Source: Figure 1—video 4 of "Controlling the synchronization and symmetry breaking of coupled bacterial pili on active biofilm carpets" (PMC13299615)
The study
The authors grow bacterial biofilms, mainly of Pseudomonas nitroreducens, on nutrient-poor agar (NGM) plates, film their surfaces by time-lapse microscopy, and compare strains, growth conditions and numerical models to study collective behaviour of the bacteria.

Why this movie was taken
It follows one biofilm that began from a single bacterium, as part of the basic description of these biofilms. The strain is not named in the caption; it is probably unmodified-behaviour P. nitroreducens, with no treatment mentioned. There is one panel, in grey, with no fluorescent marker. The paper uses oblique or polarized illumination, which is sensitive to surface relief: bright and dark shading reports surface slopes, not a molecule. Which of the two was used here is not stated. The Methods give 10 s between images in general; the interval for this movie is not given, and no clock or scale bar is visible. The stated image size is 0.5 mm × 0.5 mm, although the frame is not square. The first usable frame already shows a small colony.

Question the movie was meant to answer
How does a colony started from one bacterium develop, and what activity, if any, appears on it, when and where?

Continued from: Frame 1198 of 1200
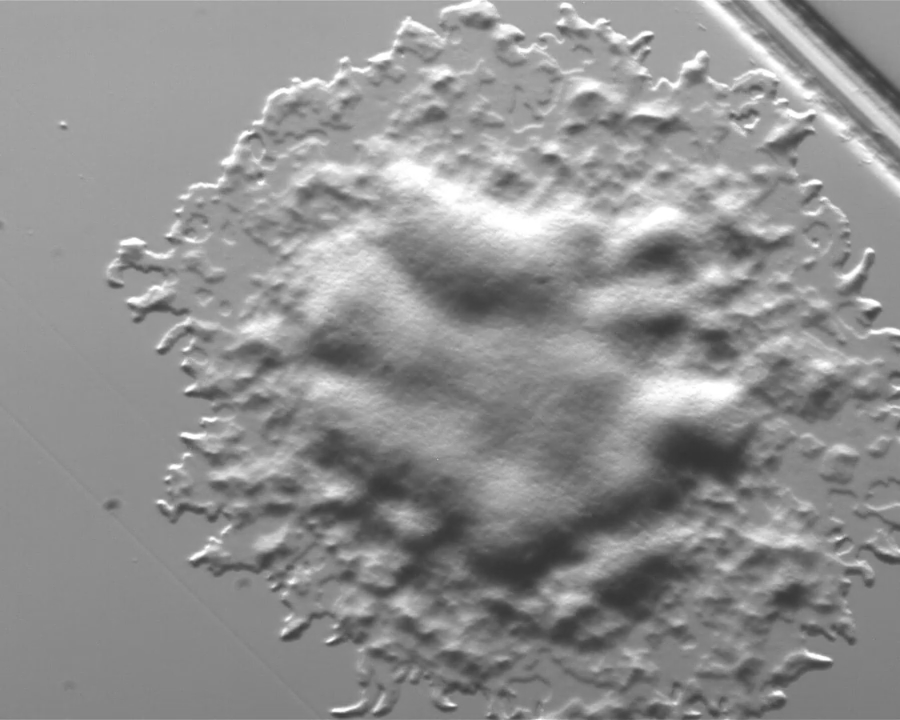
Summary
The colony grows through a repeating sequence: the rim sends out fingers, sheet fills the spaces between them, and new layers stack on the sheet. Once the interior is thick, its surface begins to pulse, and the pulses organize into waves. Division must supply the added cells, while group motility or flow in a shared wet film probably helps them advance; in related swarms, both surfactant and fluid drawn from the agar help drive spreading (PMC10540860, PMC6491038). Covered area grows about twentyfold or more, allowing for the halved magnification after frame 697.

At frame 1, the colony is a ragged, mostly flat layer with thick lobes. Between about 237 and 451, a new layer starts as raised islands, which merge and leave gaps that round and close. Stacked layers cover most of the interior by about 601–697. From 700 to 1000, the rim first elongates its fingers and then fills between them, while central mounds become fewer and steeper. By 1150–1198, the centre is a broad thick mass, and younger sheet outside it keeps mounding.

The movie shows no clock, so times are frame numbers. At 10 s per frame it would last 3.3 h, with early area doubling in about 35 min, which seems fast on poor agar. Each pulse takes about three to five frames. In the companion movie of inward waves a cycle takes about 19 frames, about 190 s if those are 10 s apart. If the beat is the same here, one frame is roughly 35–60 s and the movie 12–20 h.

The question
The movie shows how the colony develops: irregular spreading and first layers (frames 1–451), stacking (about 451–697), then outward growth around a thickening core (700–1198). It does not show the founder cell or its first divisions, so clonal origin rests on the caption.

It also shows activity, where and when. No rhythm rises above background before about frame 540. Small separate patches on thick mounds then begin to pulse (about 540–697), pulsing wavelets cover most of the thick interior (700–850), long crescents form by about 950, and crescents, closed rings and hooked, spiral-like fronts cover the merged core from about 1000 to the end. Successive fronts lie very roughly a tenth of the colony's width apart. Fingers and flat sheet show no such waves. The ridges stay in place, so the waves pass over the biofilm without carrying it along. Two limits remain: the direction of travel is not settled, because only every second frame was compared, and weak activity in thin layers before 540 could be missed.

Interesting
1. Waves appear only where the biofilm is thick, and their order grows as mounds merge: scattered patches with differing rates become one large area with a shared rhythm. This looks like local oscillators that start beyond a thickness or crowding limit and then couple through contact or fluid. I am confident of place and order, less of the cause. The companion movie of a biofilm centre is described as attached bacteria that lift periodically. Test: map height and wave phase together by confocal or interference microscopy, and compare flagellar and pilus mutants.

2. Fingers curl, fuse and enclose bare agar before sheet fills it (301–697; lower right, 850–1000). This could reflect a front unstable to local differences in fluid or cell supply; the companion movie of such fingers is described as motile bacteria in collective flow. I am confident of the sequence, less of the cause. Test: vary agar wetness, compare flagellar, pilus and surfactant mutants, and track sparsely labelled cells.

3. New layers start at separate sites: raised islands appear on smooth sheet (about frame 237), and patches appear in right-hand sheet apart from the main mass (1150–1198). The gaps left between islands then round before closing (341–451). A local crowding limit could start a layer, and surface tension could round the gaps, but filling by growth is an alternative. Confidence is good for the sites, low for the rounding mechanism. Test: map cell density and orientation, and block division while tracking gap shape.

